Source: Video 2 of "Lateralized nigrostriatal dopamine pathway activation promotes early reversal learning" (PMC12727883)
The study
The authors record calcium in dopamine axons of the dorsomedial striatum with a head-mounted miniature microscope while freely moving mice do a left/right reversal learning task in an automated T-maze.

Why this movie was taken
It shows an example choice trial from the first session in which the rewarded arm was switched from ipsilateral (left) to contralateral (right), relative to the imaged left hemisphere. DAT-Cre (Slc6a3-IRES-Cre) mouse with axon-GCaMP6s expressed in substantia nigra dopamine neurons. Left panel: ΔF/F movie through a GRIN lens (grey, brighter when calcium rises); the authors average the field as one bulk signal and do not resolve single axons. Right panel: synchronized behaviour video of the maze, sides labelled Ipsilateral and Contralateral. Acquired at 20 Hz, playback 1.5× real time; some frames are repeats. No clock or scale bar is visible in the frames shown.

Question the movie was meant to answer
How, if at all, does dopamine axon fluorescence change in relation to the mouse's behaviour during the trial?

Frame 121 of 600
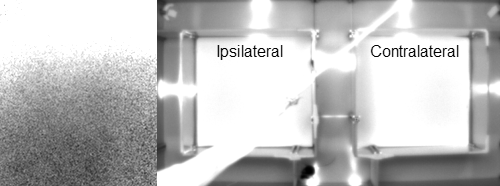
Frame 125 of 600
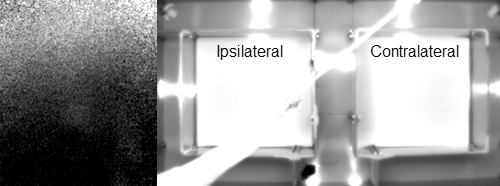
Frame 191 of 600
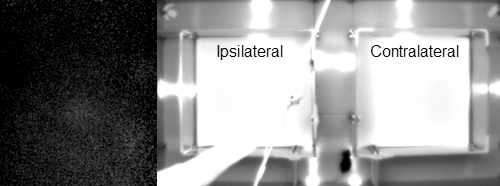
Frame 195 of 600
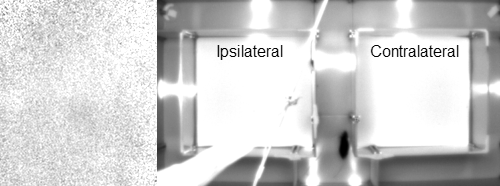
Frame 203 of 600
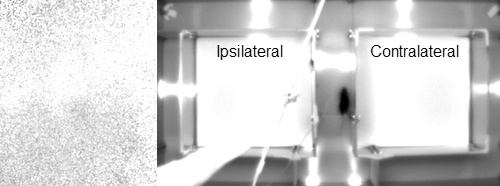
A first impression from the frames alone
The lower field falls first after each of three plateaus, a spatial order that bulk averaging would erase. Seen: at 125, 275 and 335 the lower field is below its starting grey while the upper field, or its left corner, is still at or above it. Inference: a pure gain difference from dim baseline or steady background should make all regions cross the starting level together, so it cannot fully explain opposite signs at one moment. A real delay, a travelling decline, or axons with different tuning could. Established: wave-like dopamine axon activity has been reported in dorsal striatum. The gradient is weak or reversed in the falls at 205-206 and 513, so the order is not fixed. A tilt of the focal plane with posture remains a strong alternative.

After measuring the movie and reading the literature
Two ends of dopamine view differ for seconds
In two trials of a mouse maze task, the top and bottom of the imaged patch of dopamine fibres flickered in step but differed in brightness for seconds at a time, which makes the bottom seem to "fall first" in one movie and the top in the other; whether fibre activity, tissue movement or blood flow causes it is untested.

What cannot be settled comes first. These are processed movies of two trials, with the same field layout and so probably one mouse. I found no control fluorophore, and head pitch is not visible. The cause of the effect is therefore untested.

The reader's observation holds in 3 of 3 named falls. The lower field reaches mid-grey 5 to 8 frames (about 0.25 to 0.4 s) before the upper. With the baseline grey estimated at 128.7 from a blob that vanishes there, the two ends lie on opposite sides of zero at 121-125, 272-274 and 332-335. Unequal sensitivity cannot do that, and it explains under 9% of the top-bottom difference.

The order is not a rule. In Video 2 the bottom crosses zero first in 6 of 8 large falls; in Video 1 it does so in 1 of 8, and the top is first in 5. Yet the spatial map of the difference is nearly the same in both movies (correlation 0.989), and it dominates the leftover variance (71% and 77%).

Nor is the difference mainly a delay. Fast fluctuations at top and bottom coincide to within 0.1 frame, while inserted delays are recovered. Event by event, 25 of 31 testable falls and rises fit best with no delay. The simplest account is a slow brightness difference between the ends, added to a shared signal.

Several results go against this. Six events in three episodes prefer a delay: the top is late by 1 frame around 272-277 in Video 2 and by 3 frames at 81 in Video 1, but early by 4-5 frames around 321-329 in Video 1. Video 2 has a one-frame slow lag and Video 1 none. An earlier fit gave the top band a 5-frame delay in 300-350, though neighbouring bands gave zero. The first fall is clipped, so it cannot be tested at the upper bands; its dip and rebound coincide in the lower four. Brief propagation in single events remains possible.

On cause, the slow mode is diluted at two low-gain streaks about as the main signal is, in both movies, which speaks against tilted illumination; the blob is less clean. But image shift correlates 0.46 with the mode in Video 1, and feature contrast 0.57 in Video 2. Movement, focus and blood all remain. No link to locomotion was shown (p 0.23 and 0.12).

The authors average the field and name wavelike dynamics as future work; none of Figures 1-5 plots it. Travelling dopamine-axon waves are known, as described in PMC10611775. Only the mostly standing form would be new, and only if it is calcium. Tile analysis of raw trials with a GFP or isosbestic control would decide.

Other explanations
Gain or fixed-background difference alone: rejected (~3%). Top-minus-bottom regressed on the global signal gives R2 0.08 and 0.04, and signs oppose about zero.
Travelling decline as the general rule: disfavoured (~12%). Zero delay in 25 of 31 events; order reversed in Video 1. Against this rejection: 3 episodes prefer a delay, in both directions, and Video 2 has a 1-frame slow lag.
Lateral image shift: median |dx| ~0.5 px, SD 0.7-1.4 px; dy correlates with the mode 0.16 (Video 2) and 0.46 (Video 1). Positive control: 2 px injected, 2.1 and 1.5 recovered. Not excluded, especially in Video 1.
Focus or tilt: fine-feature contrast per global signal correlates 0.57 with the mode in Video 2, against my reading, and -0.07 in Video 1. Not excluded.
Blood volume: no calcium-insensitive imaging channel found. Spatially uneven GFP changes occur in behaving mouse cortex (PMC12119086). Not excluded.
Fall-specific effect: falls minus rises 35.7 grey, circular-shift p 0.016 in Video 2; -3.6, p 0.87 in Video 1. Not general.
Link to locomotion: correlation with x-velocity 0.20 and 0.40, p 0.23 and 0.12. Not shown.

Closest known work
Nearest opened: PMC10611775 (passages), acetylcholine waves; its introduction describes Hamid et al. 2021 as finding mediolateral travelling waves in dopamine sensor and dopamine-axon calcium signals. Same: non-uniform dopamine-axon activity within dorsal striatum. Different: those signals move; here most events show no delay. Left as new: a mostly standing, seconds-long top-bottom difference in one small GRIN field in a freely moving mouse, if it is calcium. Hamid 2021 itself was not found or opened.
PMC12871720 (passages): striatum-wide fibre arrays, with non-functional fluorophore controls; larger scale.
PMC12119086 (passages): spatially uneven, behaviour-linked GFP changes; the blood rival.
PMC7771962 and PMC8387116 (abstracts only): dopamine axons between regions, or in DMS; within-field dynamics not mentioned there.
PMC12727883 (source): bulk only, names waves as future work.

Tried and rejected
Gain-only model. Delay as a general rule. Fixed fall-versus-rise order (p 0.016 in Video 2, 0.87 in Video 1). Locomotion velocity. Rate of change of global signal plus global signal: R2 0.26 in Video 2, 0.04 in Video 1, so a delay-like component is present in Video 2 only. Zero level from slope/intercept regression discarded as circular. Checks and part of 9 failed on code errors and were rerun (4, 12). Supplement images could not be opened.

